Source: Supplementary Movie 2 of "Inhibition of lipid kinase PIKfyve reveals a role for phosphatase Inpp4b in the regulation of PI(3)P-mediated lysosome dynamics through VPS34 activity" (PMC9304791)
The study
The authors ask how two enzymes that modify phosphoinositide lipids, the kinase PIKfyve and the phosphatase Inpp4b, affect lysosomes. They use immortalised mouse embryonic fibroblasts with or without Inpp4b, given vehicle or the PIKfyve inhibitor apilimod.

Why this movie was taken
It is one of four matching live recordings (two genotypes, vehicle or apilimod). This one shows Inpp4b+/+ cells treated with 10 nM apilimod for 1 h. Lysosomes were loaded beforehand with Lucifer yellow (green), a dye taken up by endocytosis that accumulates inside lysosomes. Nothing else is labelled. Single panel, spinning disc confocal, one z-plane, 37 °C, one image about every 20 s for 15 min. The printed clock (red, hours:minutes:seconds) runs from 0 to about 15:02. Scale bar 8 µm.

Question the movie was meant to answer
How do the dye-filled lysosomes behave over 15 min in apilimod-treated cells that have Inpp4b, for comparison with the other three conditions?

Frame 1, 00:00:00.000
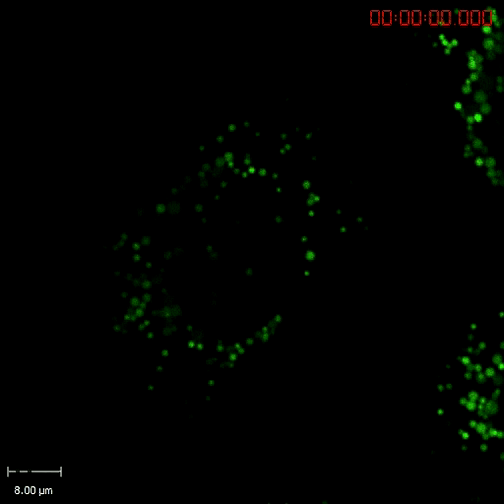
Lysosomes in these fibroblasts constantly exchange membrane and contents: they fuse with late endosomes and with one another, then shed material by fission and tubulation, while motors carry them along microtubules. PIKfyve converts PI(3)P to PI(3,5)P2 on their membranes. In other work, its inhibition makes lysosomes swell and become fewer, partly because fusion continues while fission and reformation are impaired (PMC8610251). Inpp4b removes the 4-phosphate from PI(3,4)P2 to yield PI(3)P; in breast cancer cells this PI(3)P can serve as PIKfyve substrate (PMC9531306). Here Inpp4b is present and PIKfyve has been inhibited for an hour, so the movie follows an established response rather than its onset.

At the start, the central cell still holds many separate, rounded lysosomes, mostly about 0.5 to 1 µm wide, arranged around a large dye-free region that is probably the nucleus, with a few farther out. This fits modest swelling: isolated lysosomes in the matching vehicle recording look narrower (median about 0.45 against 0.66 µm), though that is one field each. Two partly visible neighbours have brighter, more crowded lysosomes and also a few broad, dim ones about 2 µm across. These are the most swollen organelles in view, and their dimness probably reflects diluted dye, or a position out of focus. No giant vacuoles or obvious tubules appear. Lucifer yellow fills the lumen, so contact alone does not prove fusion.

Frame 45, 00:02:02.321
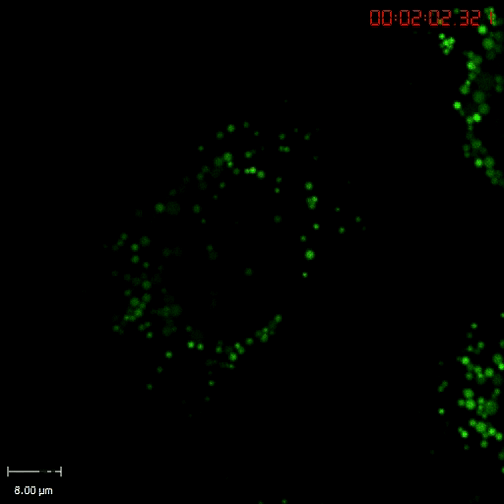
Over these two minutes the lysosome population stays close to steady state: most organelles jostle by less than about a micrometre, and their number and size do not change clearly. An hour into PIKfyve inhibition, any further enlargement is too slow to see on this timescale.

Some local transport continues. Beside the probable nucleus of the central cell, one lysosome leaves a small cluster and ends about 2 µm away, making most of that move in the first minute and then nearly stopping. This is probably a brief motor-driven step or drift with the cytoskeleton; images 20 s apart would miss faster runs.

Contacts form and break at the same time. In the lower neighbour, two peripheral lysosomes come together. In the upper neighbour a Y-shaped cluster folds one arm inward while the lysosome at the tip of another arm touches, parts, touches again and ends free. Separate dye-filled lumens remain visible, which fits reversible docking or confinement without completed fusion. No clear fission or tubule appears either, though thin tubules or brief kiss-and-run contacts could escape this single plane.

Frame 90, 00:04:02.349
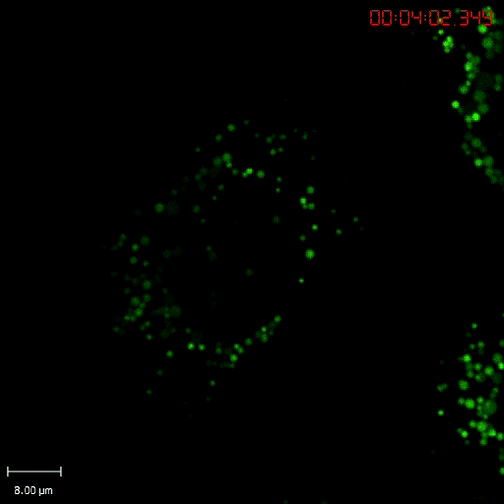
Lysosomes in these fibroblasts still change partners and travel short distances an hour into PIKfyve inhibition, while their size and overall perinuclear arrangement stay about the same. Beside the probable nucleus of the central cell, a touching cluster loosens, mostly in the last 40 s. Its brightest members shift by about 1 µm, yet several dye-filled lumens remain distinct, so at least some of these contacts were reversible associations. Farther along the nuclear margin, a close pair also spreads apart. A small isolated lysosome advances about 1 µm in steps separated by pauses, which fits intermittent motor activity, though cytoskeletal drift could contribute.

In the lower neighbour, a larger lysosome moves gradually by about 1.5 µm, so this moderately enlarged organelle remains mobile. The peripheral pair that met earlier rotates but still shows two lumens, strengthening the case for tethering or docking without full content mixing. No fusion or fission can be confirmed; separating neighbours were already distinct.

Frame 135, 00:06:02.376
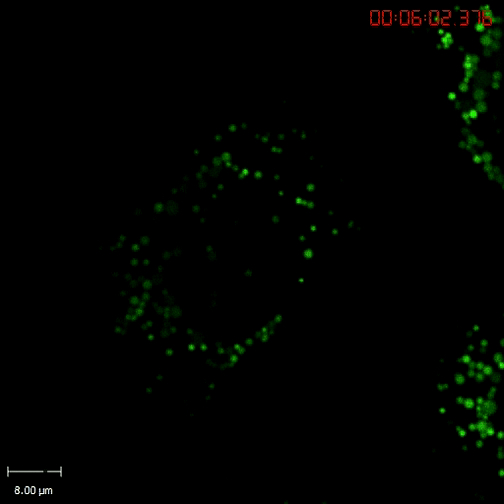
Lysosome dynamics are still mostly contact remodelling and short displacements, with no sign that PIKfyve-inhibited organelles are enlarging further. The loosened trio beside the probable nucleus of the central cell draws together and stays compact until the last 20 s, when it opens into a row. Its brightest member swings about 1.2 µm toward the nucleus, yet the lumens remain touching and distinct, so the organelles are probably tethered while a motor or a shifting microtubule pulls on one end. Nearby, two small lysosomes move further apart early on, then a pair there draws together without visibly merging.

The upper neighbour begins to shift its lysosomes as a group, by about 0.5 µm and mostly after 04:40; the bright one at its front covers about 1.3 µm. The sparse lysosomes on the outer side of the trio also shift together, inward by roughly half a micrometre, while those on the opposite side of the central cell barely move. Such shared directions suggest local cytoskeletal movement, perhaps migration in the one cell and slight margin retraction in the other, more than independent motor runs. One outer lysosome travels farther, about 1 µm, and becomes elongated in the last 40 s; motion during exposure, two overlapping lysosomes or brief tubulation could each explain this.

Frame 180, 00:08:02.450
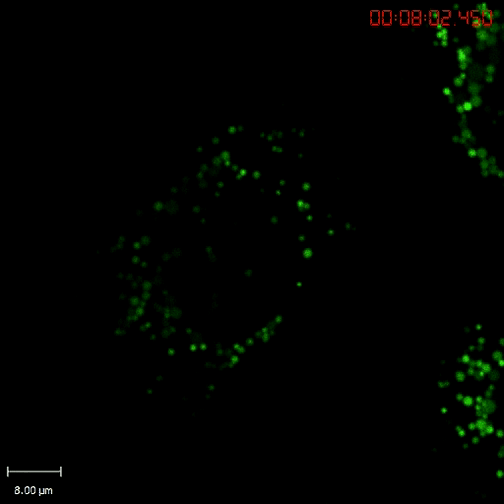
Lysosomes are moving on two scales: individually within cells, and together as a cell's interior shifts. In the upper neighbour, nearly the whole population moves about 1 to 1.5 µm, mostly in the second half of the interval, while keeping its arrangement. It slides obliquely past the central cell rather than straight at it, so the gap between the two does not clearly close. The other cells do not share this shift, so it is not stage drift; the cell body is probably migrating or its cytoskeleton contracting.

Beside the central cell's probable nucleus, the trio folds back from its row within about 20 s, supporting flexible tethering rather than lasting dispersal. A lysosome near it leaves its site between 07:02 and 07:22. A dimmer one then appears about 1.6 µm away, and 20 s later one sits just outside the cluster, about 1.9 µm from there. This is probably a single lysosome making two short runs and partly leaving the focal plane, though two organelles could trade places; neither fusion nor fission is established.

The sparse outer lysosomes creep inward again. The elongated one stays somewhat elongated, more in some images than others, but grows no longer; a motile or overlapping pair explains this as well as a short tubule would. Overall lysosome size shows no clear further change.

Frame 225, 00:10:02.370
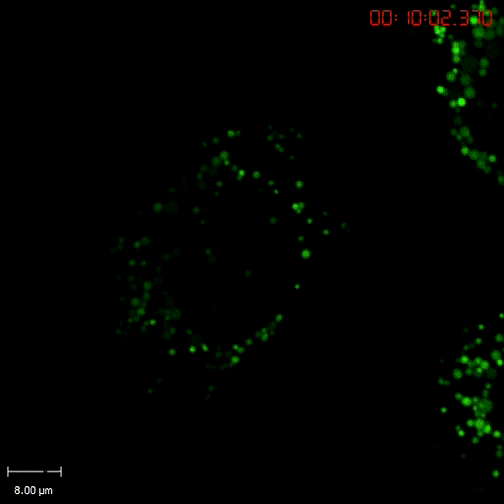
Cytoskeletal displacement continues to carry whole groups of lysosomes, while individual organelles add smaller moves of their own. In the upper neighbour the population shifts about another 1 µm on the same oblique course past the central cell, gradually and in formation. Such persistence favours migration or sustained contraction over a brief twitch. In the central cell, lysosomes on the side facing that neighbour move inward by about 0.5 to 1.3 µm, while those on the opposite side stay nearly still, consistent with continued local retraction there.

Independent transport persists. At the lower end of the upper neighbour's chain, one lysosome travels roughly 2 µm relative to the chain, fastest in the last 40 s, probably motor-driven. Over the same 40 s, the perinuclear trio shifts inward and opens into a triangle. Three separate lumens remain, so its compact phase did not produce complete fusion of the trio. Lysosome size still shows no clear increase, and no tubule or fission can be confirmed.

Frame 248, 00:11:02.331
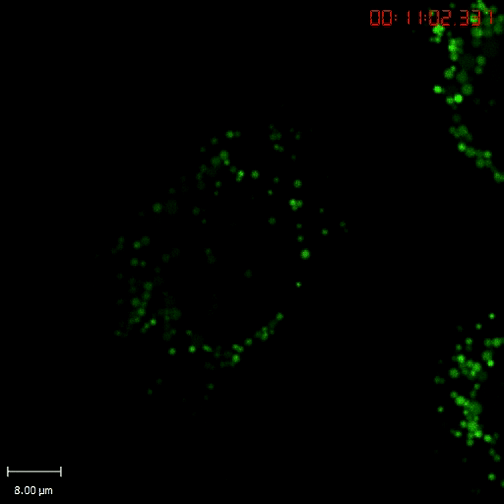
The lower neighbour now rearranges its interior on a larger scale: its lysosomes all move toward the central cell, mostly in the last 40 s. Those deeper in this cell advance about 1.3 µm but those at its front only about 0.5 µm, so the population compresses toward the leading side. That gradient fits forward displacement of the nucleus or inner cytoplasm by actomyosin tension, probably during migration or contraction, better than independent motor runs. Clusters largely keep their arrangement, and the central cell's far side is nearly still, so this is not stage drift.

The upper neighbour continues its oblique shift by about 0.5 µm. In the central cell, the trio again drifts slightly inward as a triangle with distinct lumens. Beside it, a small lysosome travels about 1.6 µm inward, mostly in the first 20 s, then stalls: probably a brief motor-driven run. No fusion, fission or further swelling is evident, and the closer packing in the lower neighbour should not be mistaken for coalescence.

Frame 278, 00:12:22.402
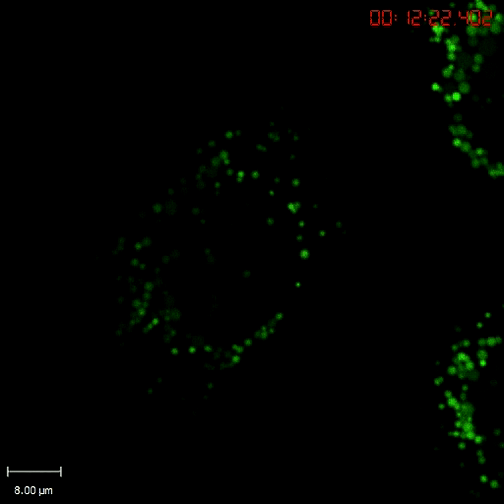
The lower neighbour continues to carry its inner cytoplasm toward the central cell, while its front lysosomes slow almost to a stop. Its deeper lysosomes move by about 1.2 to 1.4 µm but those nearest the front by only about 0.2 to 0.4 µm, so the population packs tighter. This fits displacement of the cell interior, perhaps the nucleus, against a slower front more than whole-cell advance. Actomyosin could drive it, but neither actin nor the cell margin is labelled. The clusters keep their shape and their separate lumens, so crowding still has not become visible fusion.

The central cell still supports fast transport. A close pair of small lysosomes above the probable nucleus keeps its place for about 40 s, then reappears some 2.5 µm along the cell within a single 20 s step, with spacing and tilt preserved. A motor probably carried the two as a tethered unit. Outer lysosomes creep inward again, and the trio drifts and tightens, with its lobes still discernible. PIKfyve-inhibited lysosomes therefore remain mobile, without clear further swelling.

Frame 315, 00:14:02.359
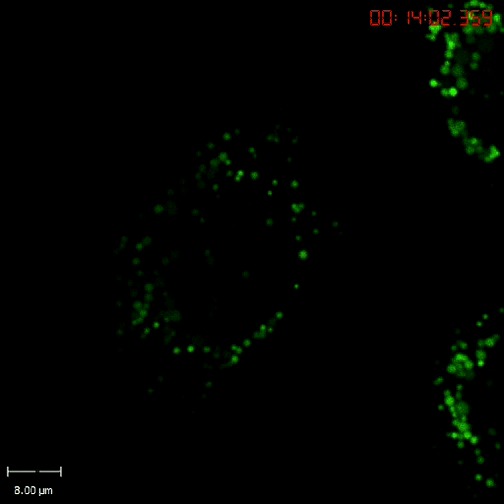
The upper neighbour draws the trailing end of its lysosome chain toward its main cluster. The cluster shifts only about 0.7 µm, while the end of the chain travels 2 to 2.5 µm, fairly gradually, so the chain shortens and clumps. Minus-end transport or actomyosin contraction could do this. In the last 20 s a bright member pressed against a group of dimmer lysosomes loses about a third of its peak signal and remains as a fainter lobe, while the group with it loses less than a tenth. Partial content exchange would do this; overlap or sinking out of focus could too, and no single larger vacuole appears.

The lower neighbour's contraction is slowing: deeper lysosomes advance about 0.6 to 0.8 µm and the front stays nearly still. Its long-docked peripheral pair, still two lobes at 13:42, shows only one peak at 14:02 with its total dye unchanged, so it may be fusing or turning end-on.

In the central cell, a lysosome beside the trio moves about 1.4 µm inward, mostly in the middle of the interval, then stalls, probably a short motor run. The trio reopens at about the same time with distinct lumens, again favouring reversible tethering. The small pair that was carried as a unit shifts again and rotates but stays together. Overall lysosome size remains unchanged.

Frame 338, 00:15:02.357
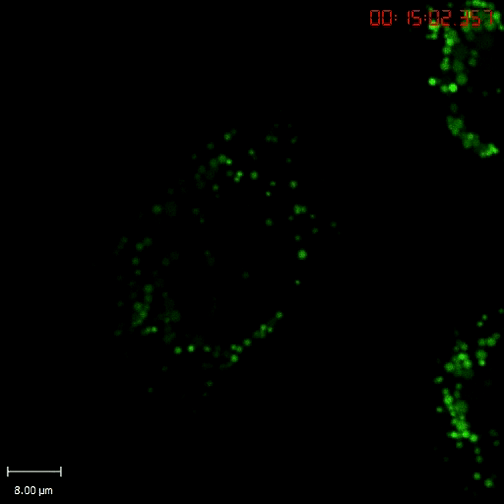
The lysosomes finish the recording much as they began: mostly separate, modestly enlarged and mobile. Central-cell lysosomes that can be followed from start to end keep the same width to within a few percent. The PIKfyve-inhibition response may have plateaued, but illumination could also have held it: in macrophages, prolonged spinning-disc exposure arrests this swelling (PMC8610251).

The lower neighbour's peripheral pair stays a single, slightly elongated body for this whole minute, keeping its total dye. It is the best candidate for fusion, though two overlapping lysosomes would look the same and membranes are unlabelled.

The interiors of the neighbouring cells are settling. In the lower one, most lysosomes move only about 0.2 to 0.4 µm, so the earlier contraction has nearly stopped. The upper one carries its lysosomes another 0.5 to 0.9 µm as a group. Its tightened chain keeps a lumpy outline, which favours clustering over coalescence into one vacuole.

In the central cell, the trio folds flatter until its lobes partly overlap, probably another turn of a flexible tether. On the far side of the probable nucleus, a small lysosome moves about 0.7 µm to meet its neighbours yet stays distinct. Nearby, a lone peripheral lysosome steps about 1.4 µm inward in 20 s, slips back and advances again, as opposing motors would produce. Whether this behaviour depends on Inpp4b or apilimod requires the matching recordings.

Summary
Lysosomes normally balance fusion against fission and tubulation while motors carry them along microtubules. PIKfyve makes the PI(3,5)P2 that, in other work, supports membrane removal; its inhibition lets lysosomes enlarge. Here the response was already an hour old. At 00:00 the cells held many separate, mostly modestly swollen lysosomes, with a few broad, dim ones about 2 µm across in the neighbours. The same was true at 15:02, with no clear further enlargement.

Contacts kept changing. A perinuclear trio in the central cell loosened by 04:02, opened into a row by 06:02, refolded by 08:02, formed a triangle by 10:02 and flattened at the end. Short runs continued, including a pair jumping about 2.5 µm in 20 s before 12:22. After 13:42 a docked pair in the lower neighbour became a single body that persisted to the end, a possible fusion.

Whole-cell mechanics added larger shifts. The upper neighbour carried its lysosomes about 5 µm obliquely past the central cell, starting near 05:00 and mostly after 06:00, and clumped its trailing chain by 14:02. The lower neighbour's interior moved toward the central cell from about 10:22, then slowed after 12:22. The central cell's facing side drew inward throughout.

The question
In apilimod-treated Inpp4b+/+ fibroblasts, lysosomes remain numerous, mostly separate and mobile for 15 min. They meet, part and regroup, with one possible fusion and one possible content exchange near 14:02, but no confirmed fission or tubulation, no giant vacuoles and no measurable further swelling: lysosomes followed throughout in the central cell kept their width (median ratio 1.00). The 00:00 and 15:02 frames show the stable size; 04:02, 10:02 and 12:22 show the remodelling contacts.

The matching recordings give context, with one field each. Isolated lysosomes have a median apparent width of about 0.45 µm in vehicle-treated Inpp4b+/+ cells, 0.66 µm here, 0.5 µm in vehicle-treated Inpp4b−/− cells and 0.8 µm with apilimod in Inpp4b−/− cells, which also contain a few dim vacuoles several micrometres wide. Swelling with apilimod is therefore present here but milder than in the cells lacking Inpp4b; more cells are needed to make this a genotype effect. Typical 20 s movements are similar in all four.

The stable size may be a plateau, or illumination may have arrested swelling, as reported for macrophages (PMC8610251). Twenty-second sampling, one plane and a luminal dye would also miss brief fission events and thin tubules, so their absence is not established.

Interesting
First, all three cells shift during the recording: the lower neighbour's interior moves toward the central cell, the upper one slides past, and the central cell's facing side pulls back, so the gap to the upper neighbour does not close. This could be chance migration or a contact response. I am confident of the motion but not of a link; membrane and actin markers, with a myosin inhibitor, across many cell pairs would test it.

Second, the trio opens and folds repeatedly while its members stay together, and a small pair travels as a unit. Physical tethers could hold lysosomes docked without fusing. I am moderately sure of tethering; lysosomal membrane markers, super-resolution imaging and depletion of HOPS tethering proteins would test it.

Third, the peripheral pair in the lower neighbour stayed docked for about 12 min before becoming one body with unchanged total dye. Slow fusion after long docking would explain it, but it had briefly looked single before and separated again. Confidence is low; z-stacks with a membrane marker and two luminal dyes loaded separately would show whether contents mixed.

